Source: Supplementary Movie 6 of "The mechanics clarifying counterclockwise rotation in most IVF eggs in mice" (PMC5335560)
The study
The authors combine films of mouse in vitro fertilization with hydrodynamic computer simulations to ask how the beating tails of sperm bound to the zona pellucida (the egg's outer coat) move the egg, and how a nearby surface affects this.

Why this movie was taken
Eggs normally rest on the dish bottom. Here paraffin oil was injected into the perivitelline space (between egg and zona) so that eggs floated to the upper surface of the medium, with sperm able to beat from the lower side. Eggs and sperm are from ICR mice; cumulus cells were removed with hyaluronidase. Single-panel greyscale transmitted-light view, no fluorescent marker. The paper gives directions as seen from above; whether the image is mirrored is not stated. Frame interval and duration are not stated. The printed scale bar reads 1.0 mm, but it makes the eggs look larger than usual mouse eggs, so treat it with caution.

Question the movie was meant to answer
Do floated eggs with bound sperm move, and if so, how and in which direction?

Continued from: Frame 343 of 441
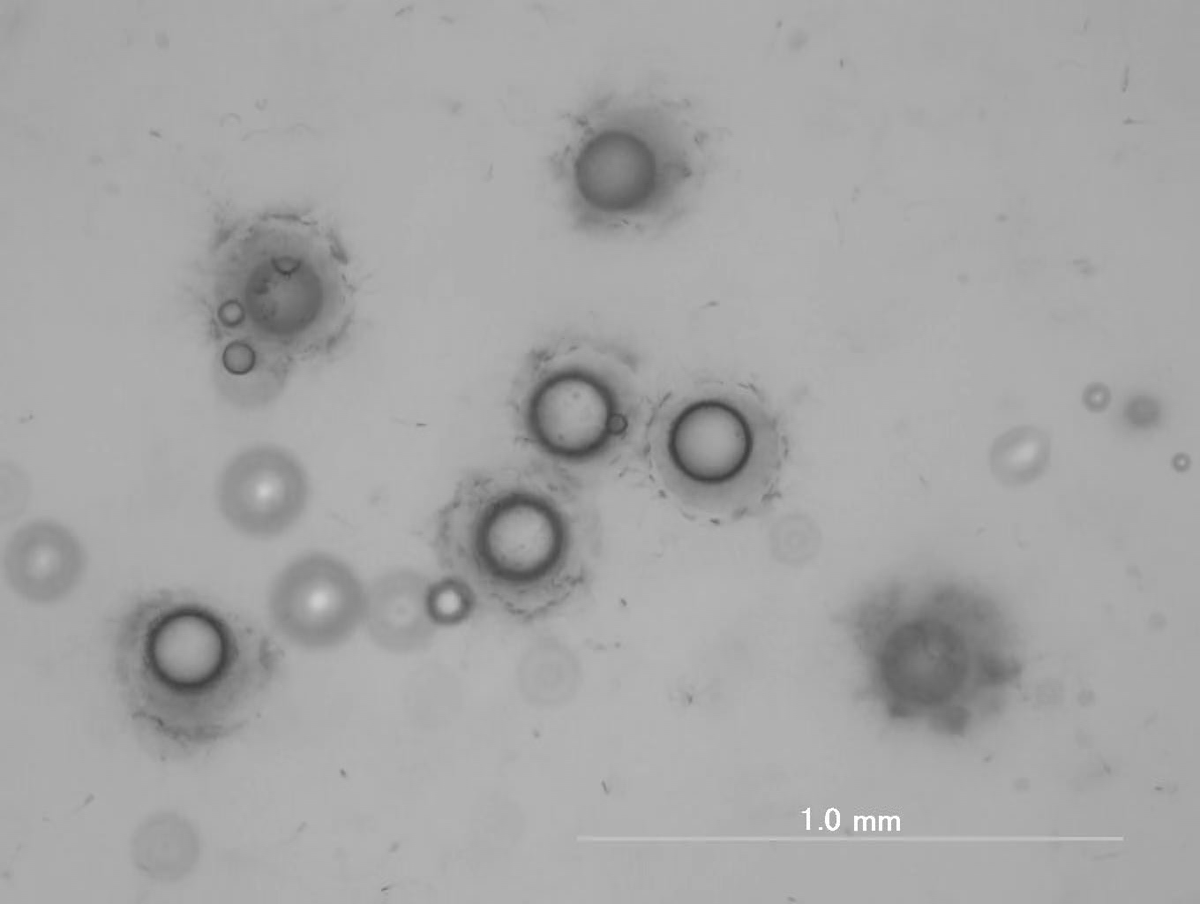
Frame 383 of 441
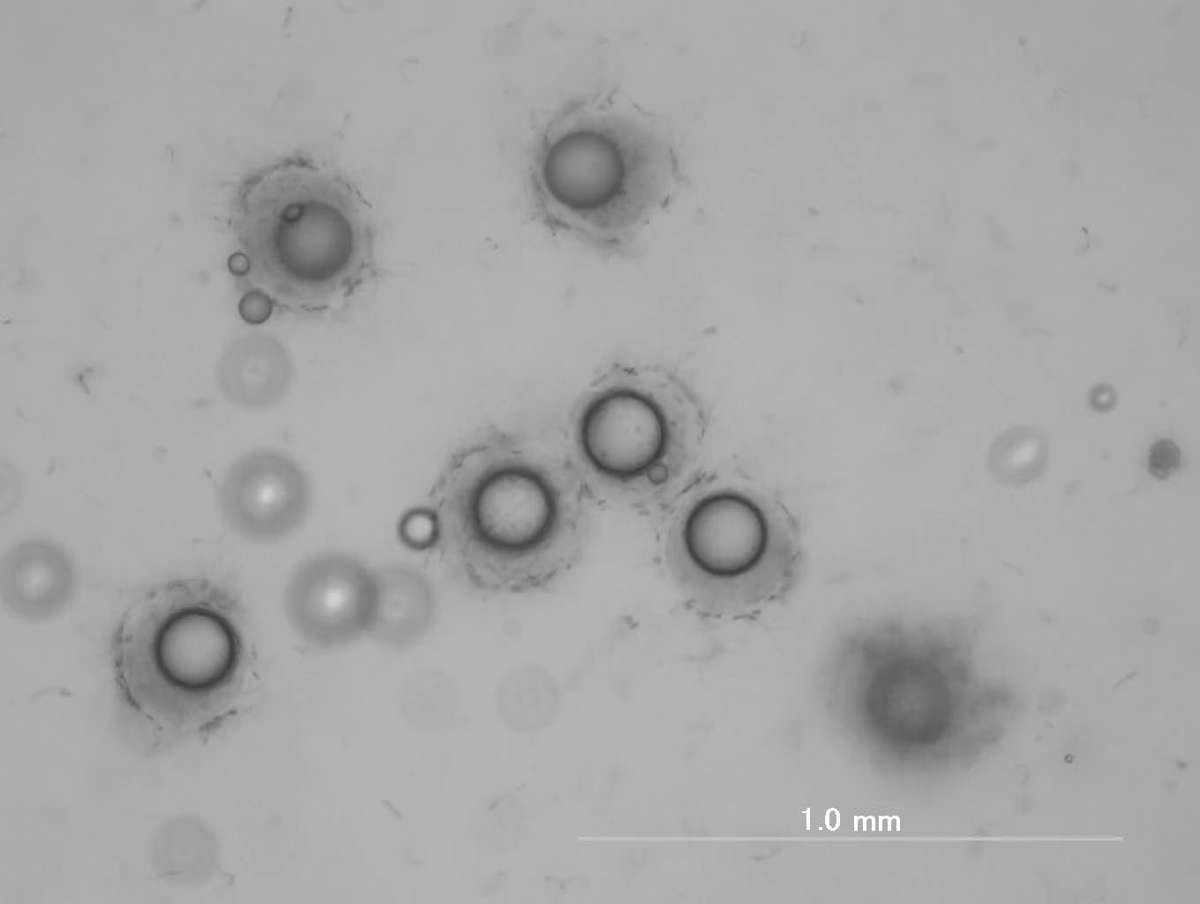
Bound sperm turn the linked raft clockwise in the image by another 32 to 34 degrees, but over a longer interval, so the average rate is about half that of the last interval. Most of the turn comes in the first half, then it slows without reversing. Inter-egg spacing hardly changes, so the joins still hold. The far egg's attached drop gains slightly less and the middle egg's droplet slightly more, probably from small tilts. Travel toward the shaggy egg also comes early and then stops, so push fades as torque weakens, perhaps because fewer tails contribute.

The lowest egg turns further, roughly 55 to 75 degrees clockwise, its sperm-rich rim patches and droplet moving together, so the raft's slowing is its own and not a change in the medium. The upper egg's zona sharpens, and it turns about 25 degrees clockwise as it shifts sideways.

The former dark-body egg sharpens and carries its edge drops past a nearly stationary stray drop, so its own sperm probably propel it. A small internal profile moves counterclockwise around the oil while the edge drops hardly turn, suggesting tilt or sliding oil rather than in-plane spin. The shaggy egg drifts without readable rotation.

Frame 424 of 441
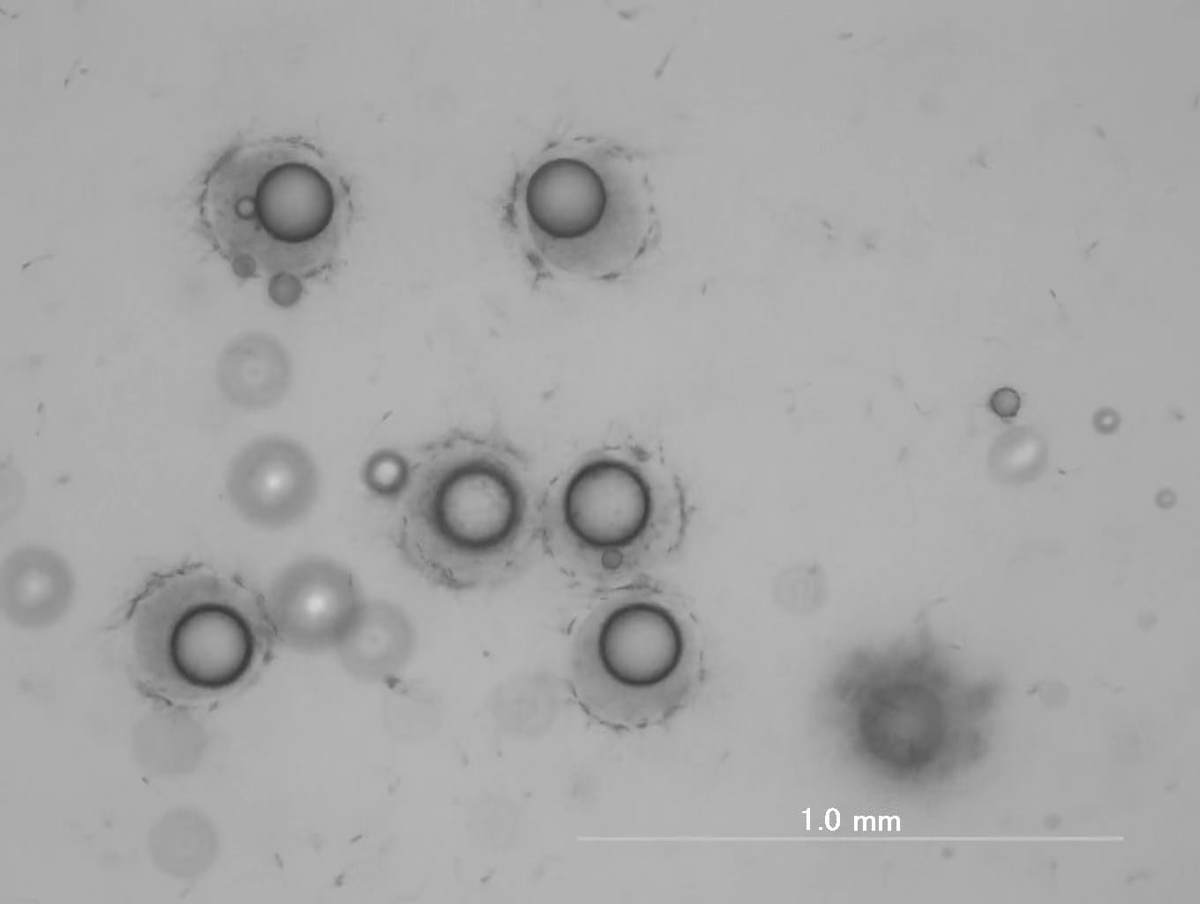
Bound sperm turn the linked raft clockwise in the image by another 32 to 37 degrees, this time fairly steadily. Inter-egg lines and the far egg's attached drop agree within about 3 degrees, so the joins still hold. The raft's travel swings away from the shaggy egg toward the lowest egg's side, as expected if its uneven push rotates with it.

The lowest egg turns roughly 50 to 60 degrees clockwise, judged mainly from its sperm-rich rim patches, with the pale body following. The upper egg quickens, turning about 40 degrees as its pale body and rim sperm move round together.

The former dark-body egg is an exception: both edge drops swing counterclockwise around it by nearly 40 degrees, mostly late, and its internal droplet and rim sperm move the same way. My reading of tilt or sliding oil now looks too narrow; this egg is probably turning counterclockwise, although loosely attached drops could mislead. The clockwise bias is therefore common but perhaps not universal, possibly depending on sperm placement or height relative to the surface. The shaggy egg shows no readable rotation.

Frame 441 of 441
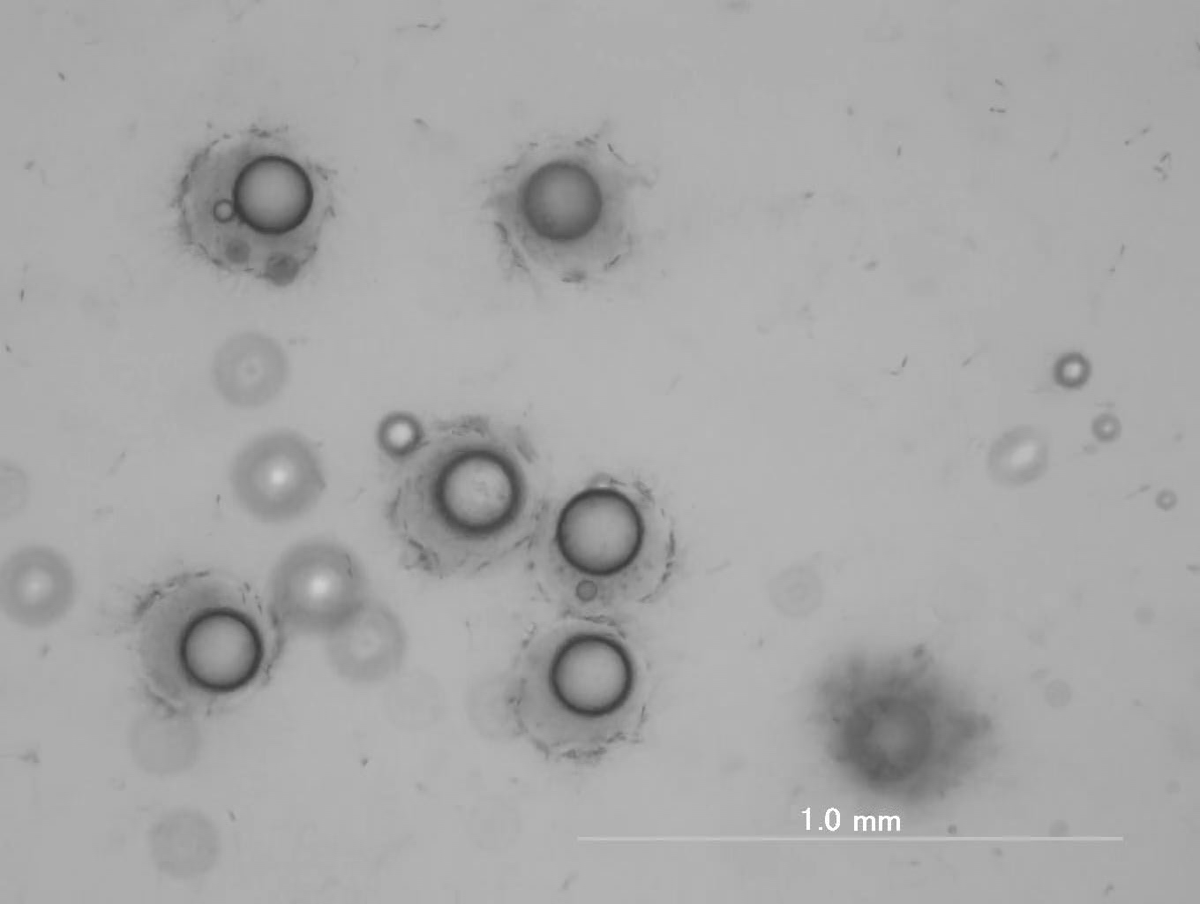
Bound sperm are still rotating the raft as the movie ends, turning it another 16 to 18 degrees clockwise in the image. The turn is fairly steady, and inter-egg lines, attached drop and small droplet agree within about 2 degrees. Adding my interval estimates gives the raft somewhat more than one full turn, so its torque is lasting. It also drifts away from the shaggy egg while stray drops beside it stay nearly put.

The former dark-body egg again shows counterclockwise movement: its internal droplet and outer edge drop shift by roughly 10 to 15 degrees, and the inner edge drop less. Both edge drops also move inward, so tilt contributes. The upper egg's droplet shifts toward the centre and defocuses, probably by tilting, and the lowest egg shows little turning.

Floating therefore does not stop sperm-driven motion. Clockwise rotation predominates, but one egg probably differs. Unknown mirroring hides the sense from above, and this movie alone, lacking bottom-resting eggs, cannot isolate the surface's role.

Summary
Mouse sperm tethered by their heads to the zona kept pushing on it with their beating tails. Where those forces did not cancel, the egg moved and turned. In this viscous regime inertia stores no motion, so rotation lasting the whole movie requires continued beating.

Between frames 3 and 441 the linked three-egg raft turned about 440° clockwise in the image, roughly 1.2 turns, without lasting reversal. It was slowest around frames 97–123, where it briefly slipped back about 3°, and fastest around frames 245–343. Many apparent halts are repeated images followed by a jump, across which the raft turned at about its usual rate, so they are gaps in the recording and not pauses of the sperm. Its path looped toward the shaggy egg, back toward the dark body, then away again, probably because its net push turned with it.

Both clear lone eggs turned clockwise from the start. The upper egg made roughly one and a half turns, slowest around frames 283–363. The lowest egg made well over one turn, slowing around frames 78–91 and 237–277 and again at the end. The former dark body came into focus as a sperm-fringed egg and turned counterclockwise by roughly 45 to 55° from about frame 383. The shaggy egg drifted, with lobes that swung slightly and returned. Many stray oil drops barely moved, which argues against general flow.

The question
Partly answered. Floated eggs with bound sperm clearly do move: they travel and rotate, mostly clockwise in the image. The raft shows this best across frames 3, 123, 237, 321 and 441. Among lone eggs, frames 172–192 are strongest, because the lowest egg's droplet and rim sperm turn together. The upper egg turns similarly in frames 3–78 and 213–237. The counterclockwise egg (frames 383–441) and the shaggy egg prevent a claim that all eggs share one direction.

Unknown mirroring hides the sense from above. Without bottom-resting eggs or an interval time, this movie cannot show whether the surface sets direction, or give real speeds. The repeated images also mean that frame number is not an even clock.

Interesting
1. The raft's eggs stay joined and turn almost rigidly once the middle egg is in focus; before about frame 150 its droplet lines swing unequally, so it tilts or the joins give. Sticky zonae, leftover cumulus matrix or entangled sperm could transmit torque between them. The coupling is fairly certain; its cause is not. Labelling hyaluronan and sperm, or adding hyaluronidase during filming, would test it.

2. One egg probably turns counterclockwise after coming into focus among clockwise neighbours. Its edge drops, internal droplet and rim sperm agree in direction. Its sperm placement, tilt or distance from the surface may differ. I am fairly confident of the direction, less so of its size because its drops also shift by tilting. Three-dimensional imaging with labelled sperm heads and a marked zona would separate these.

3. Travel and rotation can separate: the raft turned almost on the spot in frames 256–277, its turning quickened late in frames 213–237 without faster travel, and the shaggy egg drifted without lasting rotation. Probably the arrangement of active tails sets the balance of push and torque, while a dense coat may hinder turning. The first observation is fairly certain; the explanations are guesses. High-speed tail tracking, varied sperm numbers and stripping the coat would test them.

